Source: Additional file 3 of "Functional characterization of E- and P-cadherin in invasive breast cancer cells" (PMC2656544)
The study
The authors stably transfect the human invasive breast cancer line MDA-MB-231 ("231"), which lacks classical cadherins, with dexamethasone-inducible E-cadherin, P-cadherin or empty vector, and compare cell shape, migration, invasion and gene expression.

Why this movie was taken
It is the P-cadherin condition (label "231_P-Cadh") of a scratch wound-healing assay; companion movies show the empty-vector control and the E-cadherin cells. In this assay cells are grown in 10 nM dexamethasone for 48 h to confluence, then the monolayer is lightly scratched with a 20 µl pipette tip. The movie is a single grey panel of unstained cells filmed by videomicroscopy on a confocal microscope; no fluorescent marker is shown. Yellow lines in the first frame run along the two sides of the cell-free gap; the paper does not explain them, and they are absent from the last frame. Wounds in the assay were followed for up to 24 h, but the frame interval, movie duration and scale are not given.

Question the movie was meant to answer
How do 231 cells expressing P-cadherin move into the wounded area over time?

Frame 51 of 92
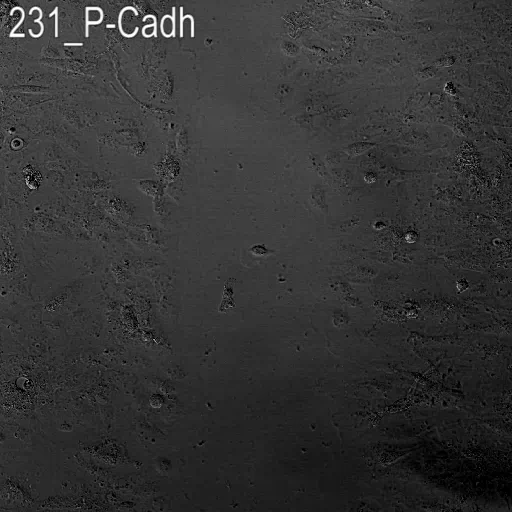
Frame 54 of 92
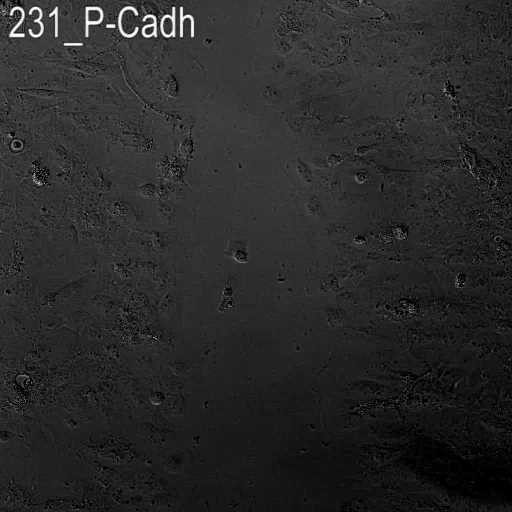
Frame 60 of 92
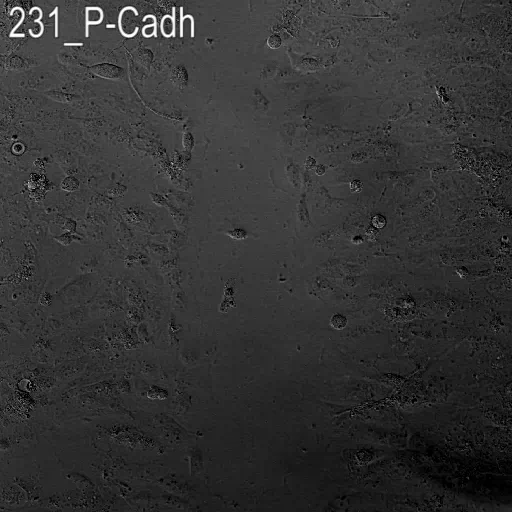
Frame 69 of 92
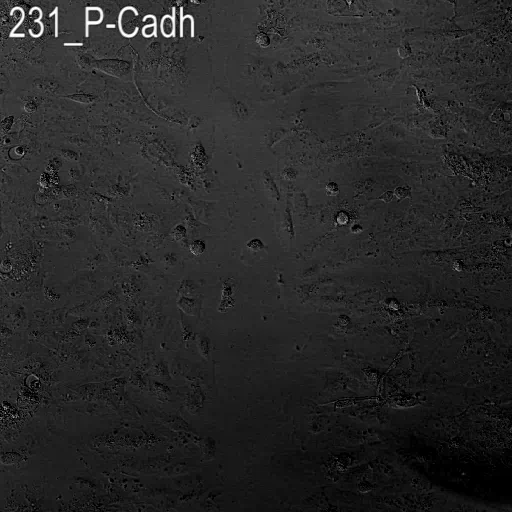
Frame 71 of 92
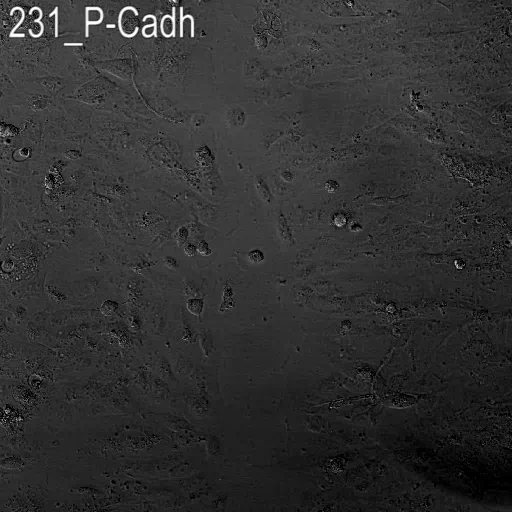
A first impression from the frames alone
A branched, cord-like cell assembly forms inside the sheet and is carried forward with its geometry mostly kept. The notes do not mention this structure. Seen: granular bodies gather around frames 42-44, and by frames 47-49 they form a long oblique rod with crossing arms. Between about frames 65 and 71 it simplifies into a few bodies joined by straight struts: a flat spindle, a granular body toward the gap, a middle body and an oblique rod. From frame 71 to 88 these keep nearly the same relative positions while the assembly shifts gapward, although cells elsewhere change shape within a few frames. Known: 231 cells can build cord-like networks in matrix. Inference: a few cells may have joined into a mechanically linked cord, perhaps through P-cadherin contacts, or may be crawling on a shared strand of matrix or debris. A stable branched structure in a two-dimensional scratch sheet is unusual.

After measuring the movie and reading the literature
Branched figure is perhaps one long cell
A branched figure in the advancing cell sheet is real but was seen once, and it looks more like a very long bent cell lying across its neighbours than a cord built by several cells, although without stains this cannot be settled.

What cannot be tested comes first. The movie is unstained and flat, so whether this figure is one cell, several joined cells or cells on a strand is not decidable, and it was seen once, in one of three movies.

The figure itself is real. From frame 45 an oblique rod crosses a dark ridge and later resolves into a granular tapered arm, a strut, a rod, an upper granular body and a flat spindle. The bodies said to gather at 42-44 look like a single division: a cell rounds, splits at 43 and flattens by 45. Frame 44 repeats 43, and the rod appears at the next exposure; I found no focus or splice jump, and its origin is not seen.

Over frames 75-87 all six pairs among arm, junction, kink and rod end keep within 3 px while moving about 16 px, roughly as far as the sheet. The flat spindle slides by up to 5 px, and by more before. At frames 90-91 the bent strut and rod look straight. By hand the angle goes from 152 to 179 degrees, but the contrast test is nearly tied and the automated tracing disagreed at 91.

Does kept geometry require a special link? Within this movie, co-moving patches occur at 18 sites outside the figure, against 3-7 by chance. So it does not, and this fits the collective movement the paper reports. The companion movies do not strengthen this: E-cadherin site counts are near chance (43 against 34-39) and control is barely above it (6 against 2-4). Against my reading, the figure's box holds 46 of the 144 hits.

Single cells at least 50 px long were seen by eye in both companions at frame 81, at least nine in the control and three in E-cadherin, so a rod-like cell needs no cadherin. But the arm, strut and rod together reach about 110-115 px, near the longest cell I read in the control (about 108 px), and neither companion showed the whole kinked figure.

I favour one elongated bent cell carried by the sheet (55%), over a P-cadherin cord (20%), a strand (15%) or overlap (8%). All four source figures were viewed and none shows the figure. Papers opened describe cords on Matrigel and nanotubes in this line, which are different structures. What remains new is one undescribed event of modest interest.

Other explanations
(1) Several cells joined in a P-cadherin cord, about 20%. For: P-cadherin and catenins lie at contacts; strong co-motion in the figure's box; total length near the upper limit for one cell; 0 of 2 other movies show the whole figure. Against: co-motion is not unique (18 other sites), the flat spindle slides, and long single cells occur without cadherin (at least 9 in one control frame). Junction staining is the needed test and cannot be run. (2) Acellular strand or debris with cells beside it, about 15%. For: abrupt onset, double-lined straight rod, straightening at near-constant length. Against: the arm reorients and lengthens over f46-63, with granular content and tapering tips. (3) Chance overlap of unconnected cells, about 8%. For: crowded texture, rod crosses a visible ridge. Against: 6 of 6 arm-junction-kink-rod pairs stay within 3 px. (4) Imaging artefact, about 2%: persists more than 45 frames and moves; correlation over f43-45 is ordinary (0.23 here, 0.18 elsewhere on the right).

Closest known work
Nearest opened: PMC2656544 (source, passages): same cells and movie; collective advance and retained mesenchymal traits are reported; what is left is one unexplained branched figure. PMC8160375 (passages): MDA-MB-231 cords on Matrigel; same line, but on gel, without P-cadherin. PMC13702676 (passages): tunnelling nanotubes and scratch assay in MDA-MB-231; same line, thin tubes rather than thick bent rods. PMC6863396 (passages): rear retraction in A2780 cells, mainly in 3D matrix; related only to the idea of a trailing process. PMC2910720 (search opening only): P-cadherin and motility in DU145. None opened shows a kinked rod straightening in a 2D sheet; the search was short.

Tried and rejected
My first draft used 43 E-cadherin sites as evidence that co-motion is ordinary: the shuffled null gives 34-39, so that is withdrawn. The control count (6 against 2-4) is weak and also not used. The sparse-corner test failed to recover the figure itself, so its absences are not used. Random-pair comparison (median 9.3 px elsewhere vs 1-5 px here) mixes hand-picked points with pairs on different cells; it points to coherence but is not a fair test. Minimal-path bend tracing was noisy and contradicted the eye at f91. A focus or splice jump at f43-45 was looked for and not found. A co-moving site may be one large cell, so sites are not counts of cell groups.

